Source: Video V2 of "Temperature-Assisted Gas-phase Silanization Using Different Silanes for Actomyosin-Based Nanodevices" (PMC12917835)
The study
The authors coat glass and a UV-curable polymer with different silanes from the vapour phase in a vacuum oven, then test the surfaces in in vitro motility assays with purified proteins. There are no cells. Heavy meromyosin (HMM, a motor fragment of rabbit fast skeletal muscle myosin II) is adsorbed to the surface, and actin filaments are added with ATP.

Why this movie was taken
It is one of the example recordings on flat coated glass, most likely coated with perfluoro-octyltrichlorosilane (FOTCS); the list of files does not fully settle which silane. Single grey panel, epifluorescence, 100x oil objective, 22 °C. Bright marks are rabbit actin filaments labelled with rhodamine-phalloidin; the myosin is not labelled. The paper states acquisition at 5 frames/s over 40 s, but this file has 40 frames, so its frame interval is uncertain. No clock or scale bar is visible.

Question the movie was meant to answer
How do actin filaments behave over time on this myosin-coated surface, and do they all behave alike?

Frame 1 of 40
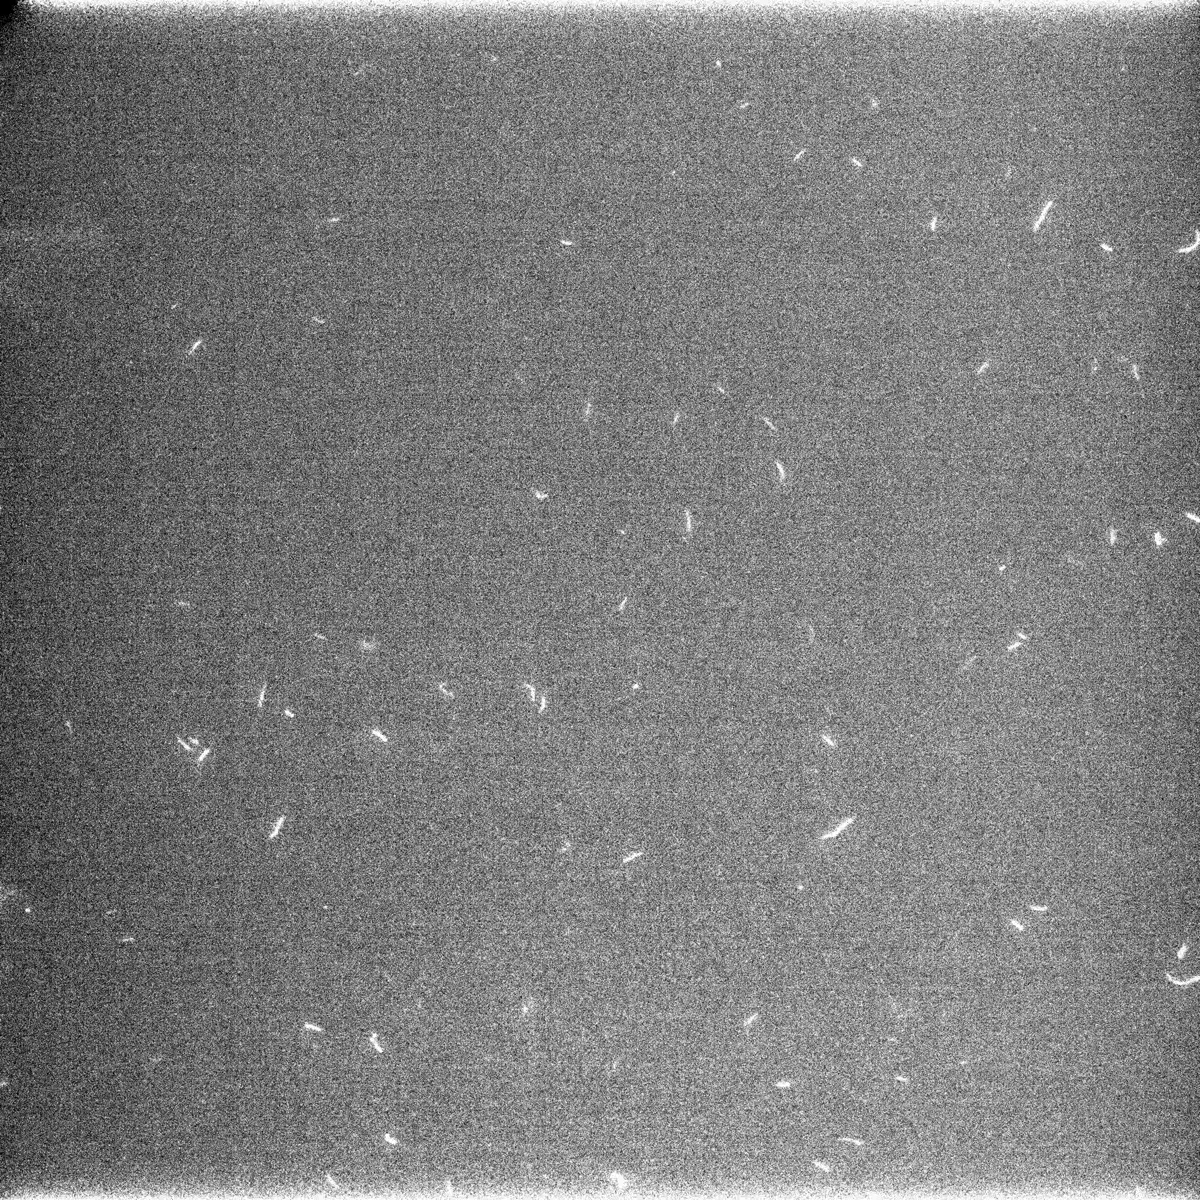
This is a reduced muscle motor: purified HMM stuck to silanized glass, with actin filaments lying on top and ATP in solution. HMM keeps both myosin II heads and a short stretch of tail. In working assays, each head binds actin, releases phosphate and then ADP as it swings its lever arm, and lets go when ATP binds again. Because each fast skeletal head stays attached only briefly, many heads must take turns to keep a filament held and sliding, pointed end leading. The surface coating matters because it sets how many heads adsorb in a functional posture; heads that are damaged or badly oriented can hold actin without cycling. The movie tests which filaments are propelled and which are held.

At the start, actin is sparse and mostly short, with a few longer filaments, some of them curved. The filaments point in all directions, as expected on a flat surface with no tracks to guide them. Many are sharp, so they probably lie on the HMM layer. Others are faint or smeared, perhaps loosely attached and fluctuating, drifting above the focal plane, or moving during the exposure. The unlabelled HMM is invisible, and a single frame cannot separate sliding filaments from stalled ones.

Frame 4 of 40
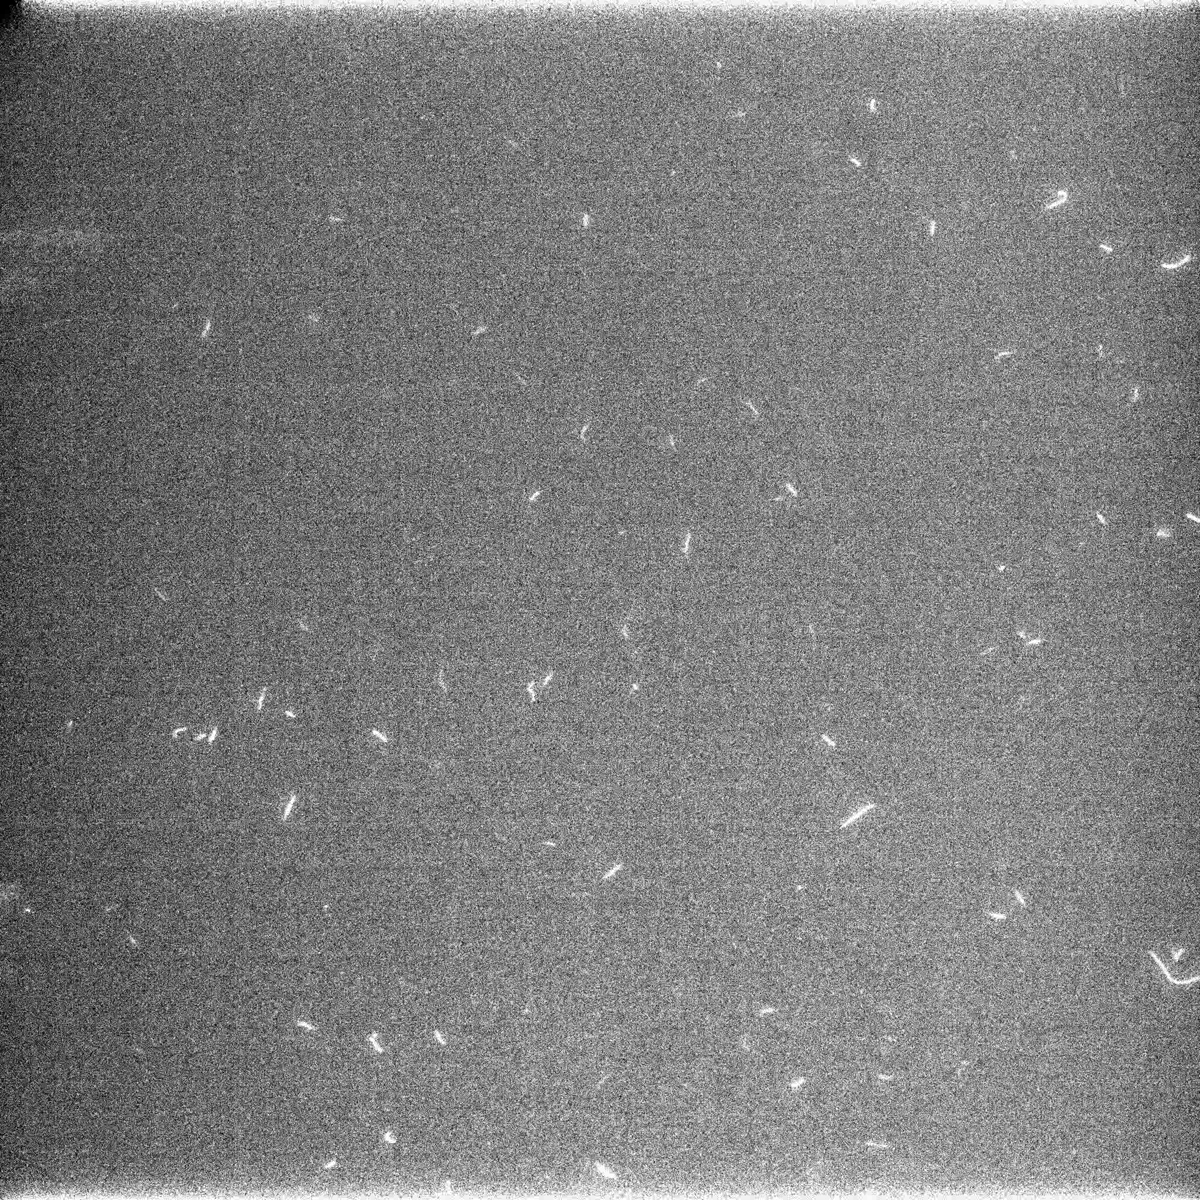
The HMM layer is now clearly working: many filaments slide along their own axes, as expected if ATP-cycling heads propel them, since drift or flow would carry neighbours together. The long filament between centre and right edge advances lengthwise. At the right edge another lengthens into view, its body following its leading tip round a bend, as when heads along its length hold it to the path the tip has found. Several long and short filaments cover similar distances, which fits sliding speed being set mainly by how fast heads detach rather than by how many are engaged.

Not all filaments behave alike. Several short ones stay put, although some are just as sharp as the movers, so sharpness does not predict motility. Probably non-cycling heads or direct sticking to the coating hold them. One longer filament near the upper right curls its front into a hook; either its tip was steered round or it snagged while the rear kept pushing.

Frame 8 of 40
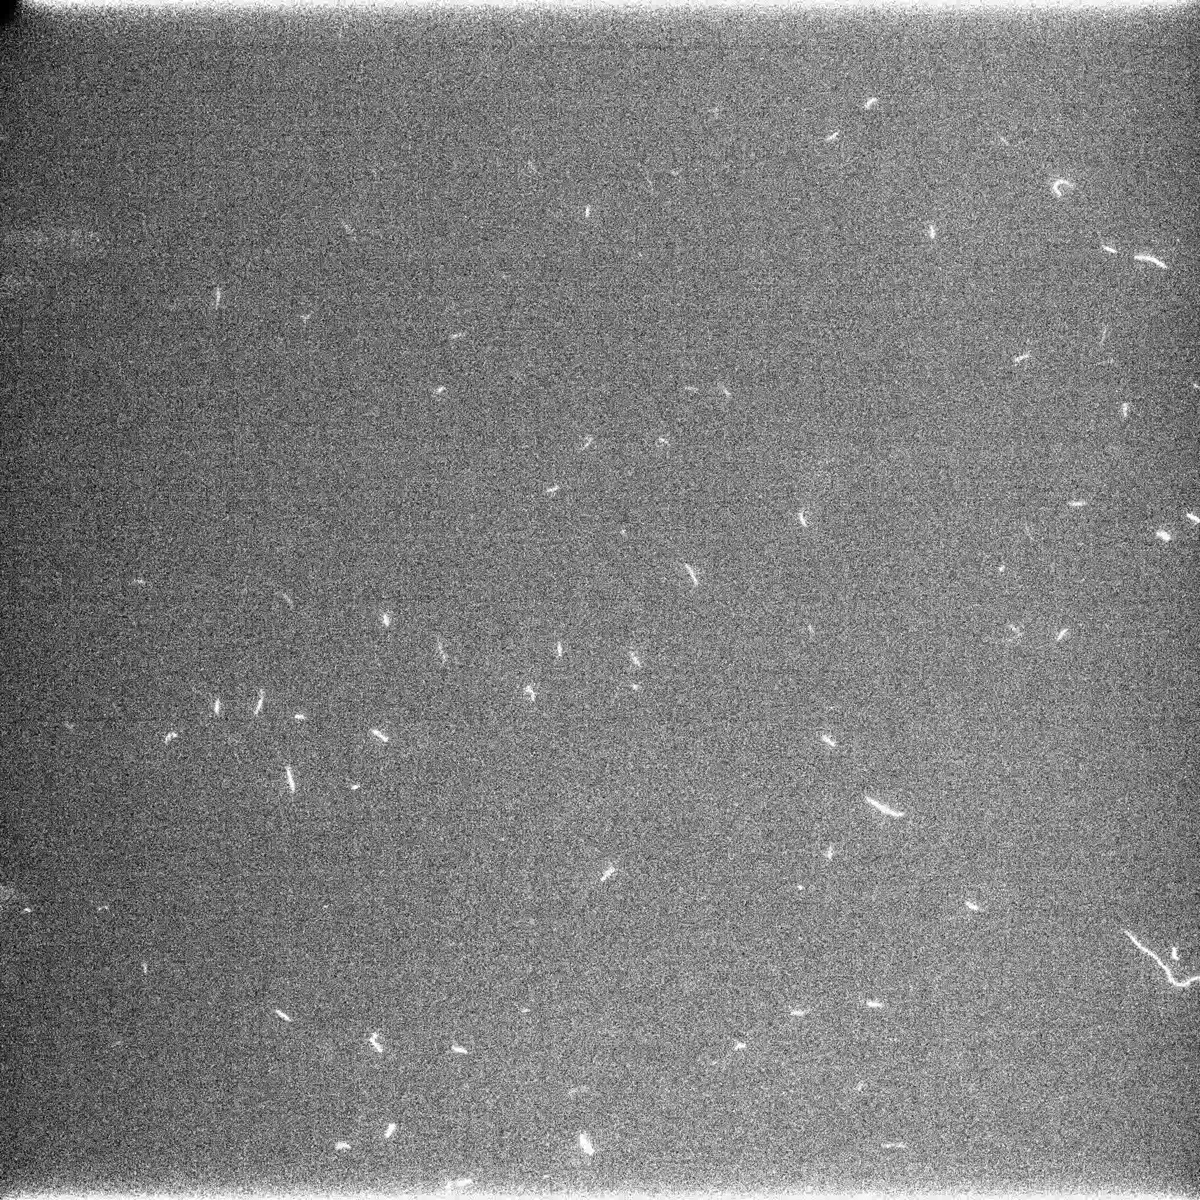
The HMM layer steers filaments as well as pushing them: only the leading tip is free to choose direction, and heads along the body hold the rest to that path. The central long filament shows this. Its tip swings through a bend, the rear passes through the same bend, and by now the whole filament has straightened onto a new heading. The filament entering at the right edge also feeds through a fixed bend as its tip advances. Thermal bending of the free tip before the next head catches it probably sets these turns.

The hooked filament pulls its rear into a tight ring, which then opens to an arc with little net travel; tight circling or a held tip would both fit. Several short filaments remain in place, some swivelling slightly, which suggests attachment at few points.

Filaments also exchange with solution. A short slider at lower right fades and vanishes, probably detaching, while new filaments sharpen elsewhere, probably landing.

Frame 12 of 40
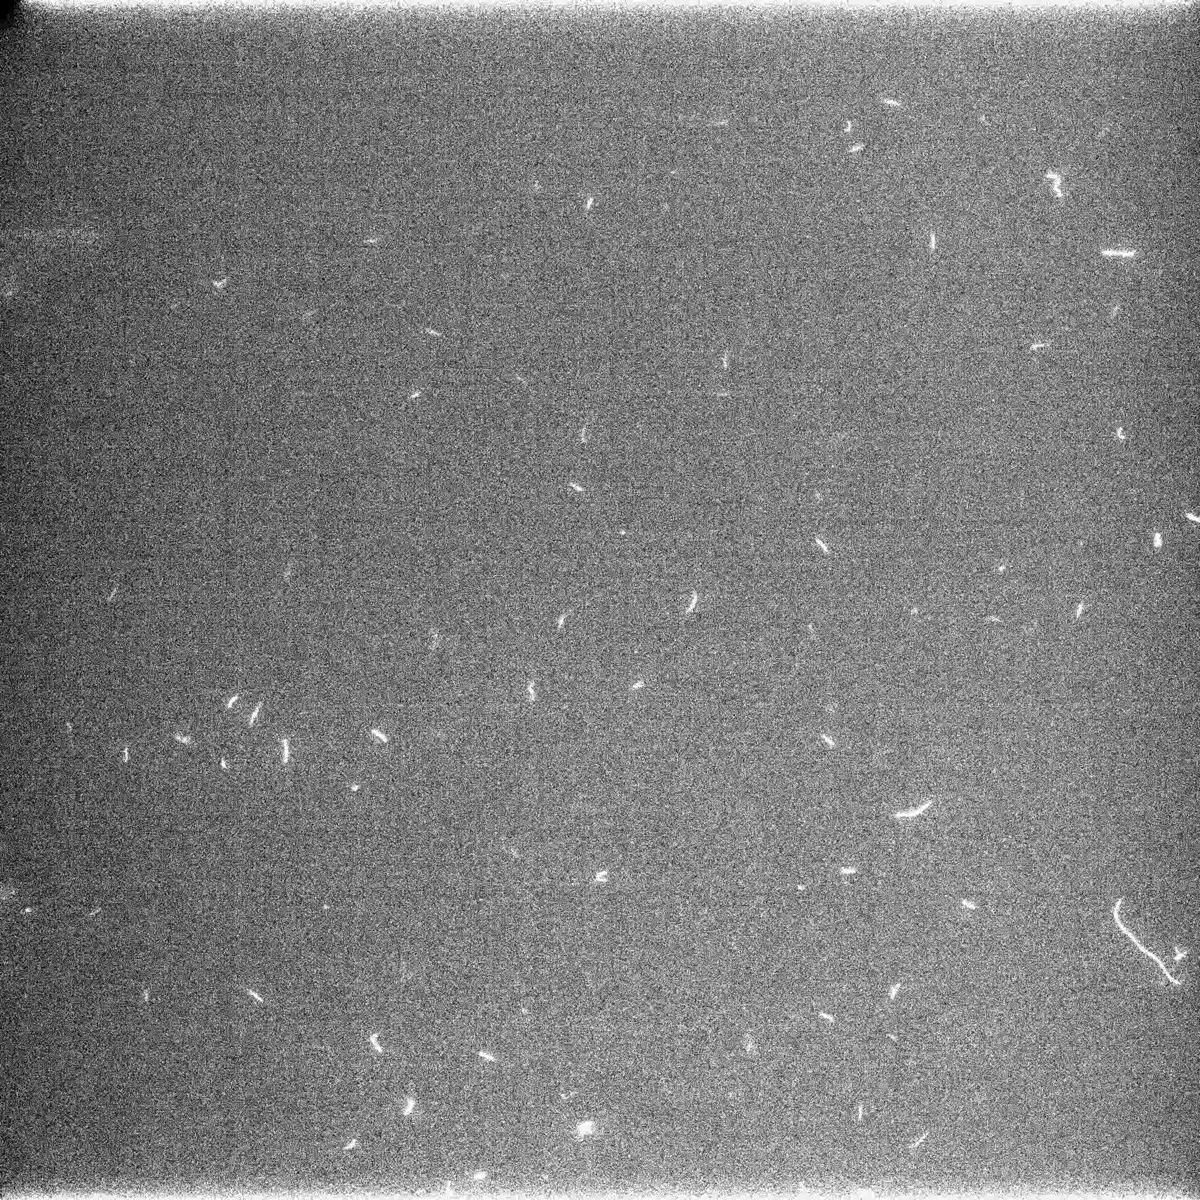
The HMM layer now carries the long right-edge filament fully into view, and both of its ends advance by about the same amount. Its tip curves onto a new heading while the rear feeds through the old bend, so heads drive and guide it along its whole length. The central filament also turns: its tip swings to the other side and the body follows without stopping. Short sliders cover similar distances but swing through larger angles, probably because they have less body held to the path.

The hooked filament near the upper right folds, unfolds and kinks without leaving its spot. That weakens the tight-circling reading and favours a pinned point, with active heads buckling the rest. A short filament beside the right-edge one pivots in place, and several others stay fixed, so cycling and non-productive contacts coexist on this surface.

Below the hooked filament, a slider reaches a short filament that had been held since the start. The short filament shifts about two-thirds of its own length toward the slider as they touch, so its hold has loosened. The slider runs over it without stopping, and the extra brightness it adds to the pair fades over the next frames. The encounter does not trap the slider, but it may be costing the short filament its place.

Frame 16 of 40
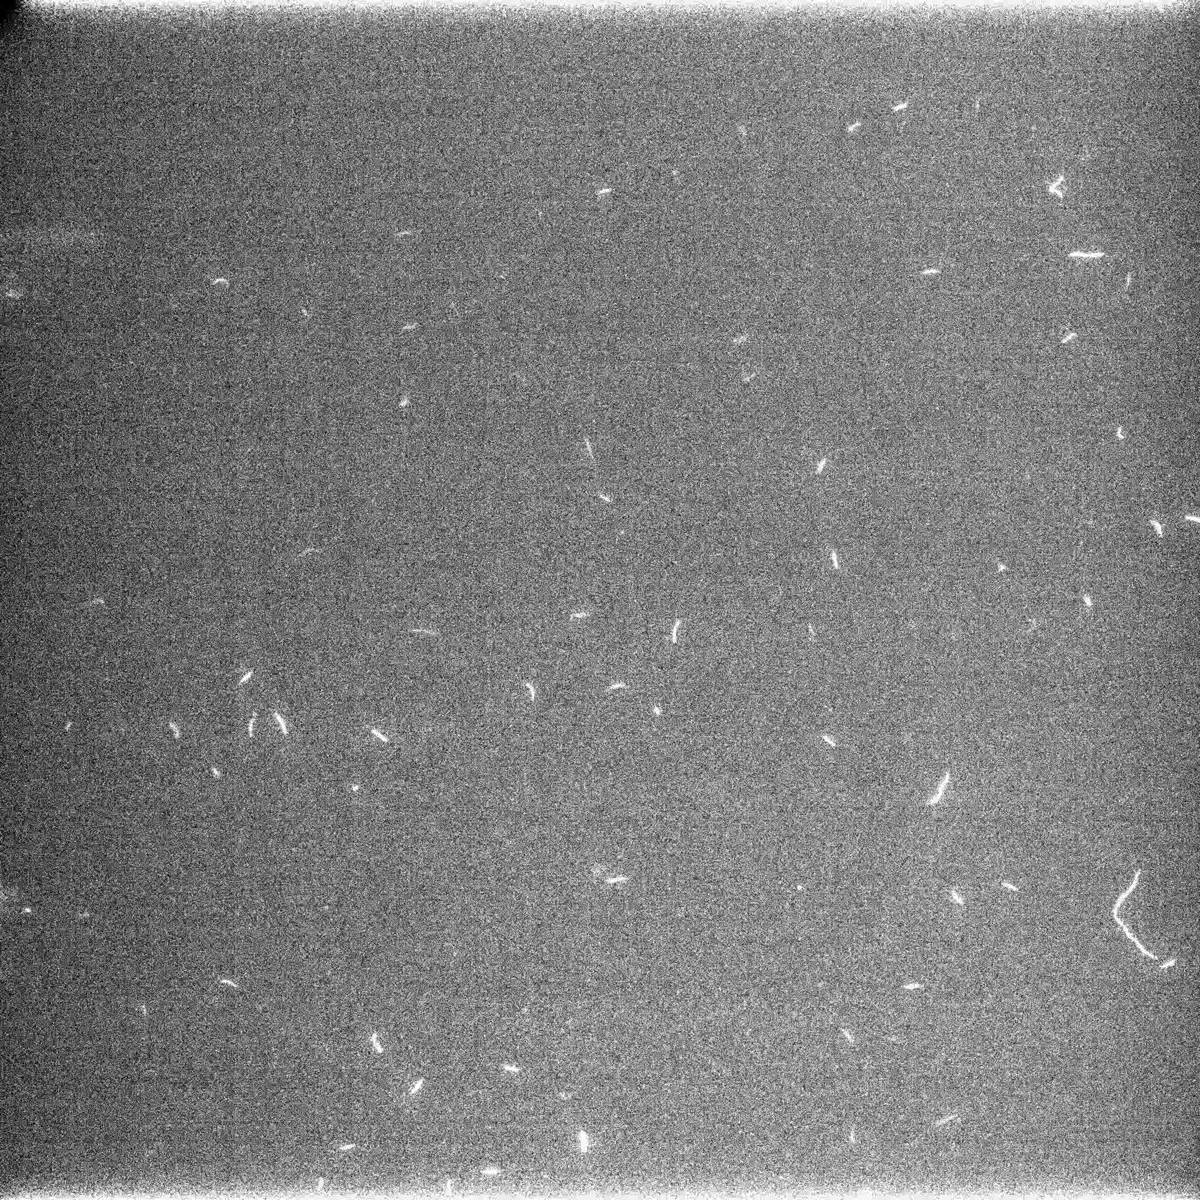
The HMM layer keeps speed steady while filament length varies, which supports detachment-limited sliding. The right-edge filament, the central one and a shorter straight filament below the hooked one each advance by about the same amount, although the first is roughly three times as long. The right-edge filament's rear still follows its tip through the stationary bend, and the central filament keeps curving round.

Free heads also capture actin from solution and put it to work quickly. Two short filaments, one above the fixed short filament at centre right and one to the lower right of the central slider, sharpen from faint smears and then slide. Nearby, a short slider fades and disappears, probably detaching because few heads held it. The straight filament below the hooked one clears the place where it met a held short filament, and nothing is left there, so the encounter probably dislodged the short one, though bleaching or loss by chance would look the same.

The hooked filament folds again without leaving its spot, strengthening the pinned-point reading. The pivoting filament beside the right-edge one now creeps a shorter distance than the sliders, so its hold may be weak or intermittent. Several fixed filaments remain among movers, which points to local holding contacts rather than general ATP depletion.

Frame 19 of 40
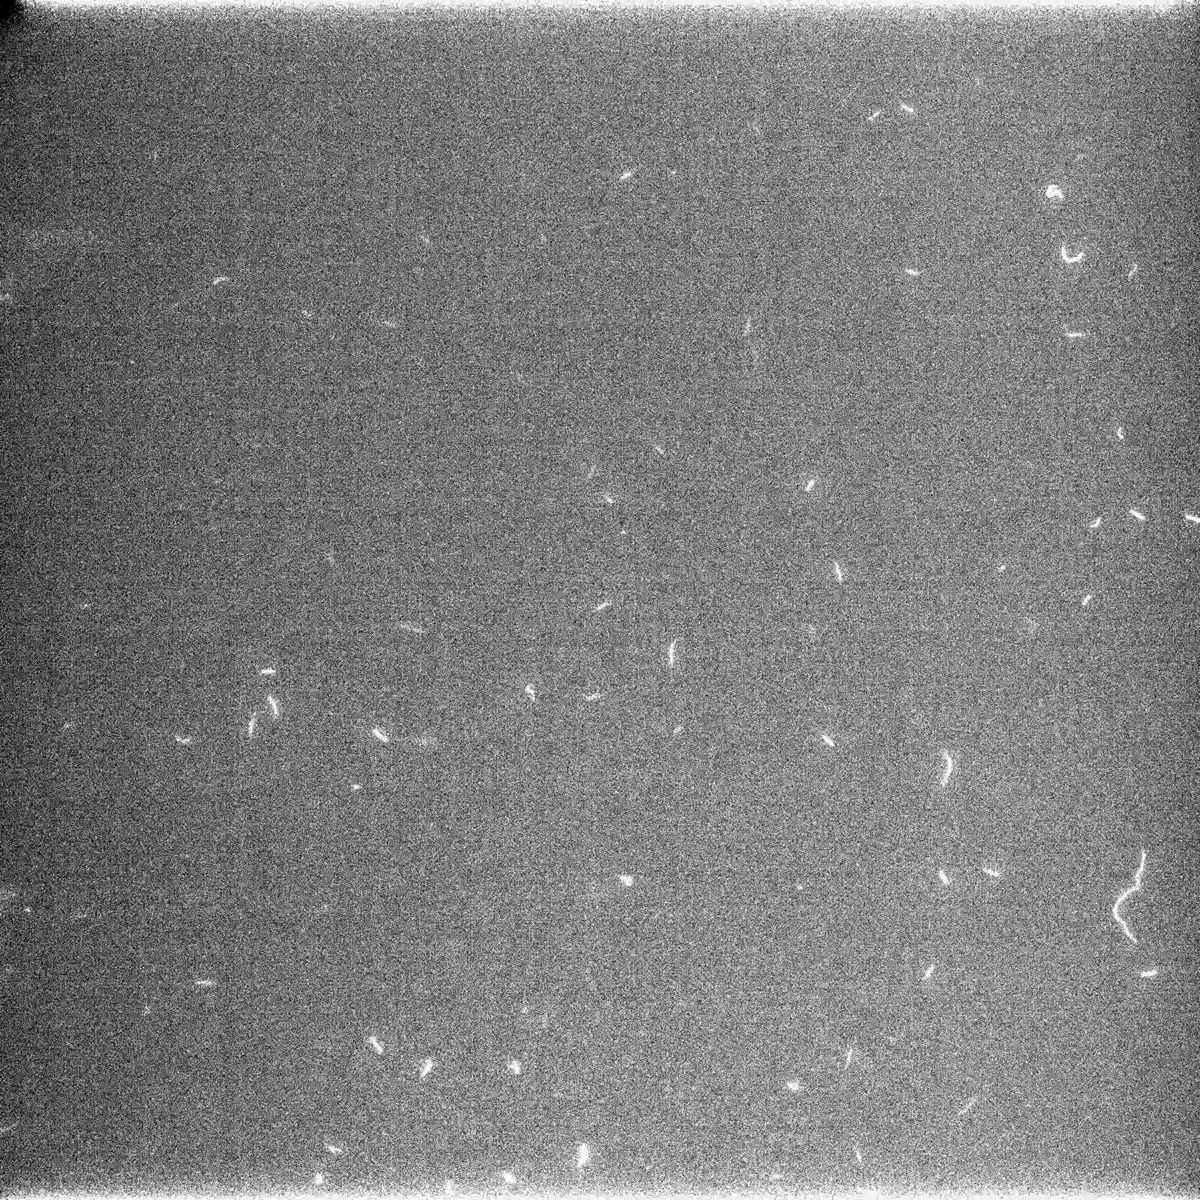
The HMM layer has now buckled a second filament, showing how the motors behave when a leading tip stalls. The slider below the hooked filament had been straight. Its front then almost stops while its rear keeps advancing, and the body bows into a U. Heads behind the front probably keep pushing against a non-cycling head or a sticky patch, and actin bends under that compression. The hooked filament nearby crumples into a compact tangle, as a pinned point with active heads would produce.

Elsewhere propulsion continues without obvious slowing. The long right-edge filament adds a second bend as its tip turns, and the central slider curves back the other way. The short filament beside the right-edge one now travels about as far as the sliders, so its earlier hold was temporary. A faint smear near the right edge sharpens into a filament, probably a landing, while one moving short filament dims, perhaps loosening its hold. Several others remain fixed or only swivel.

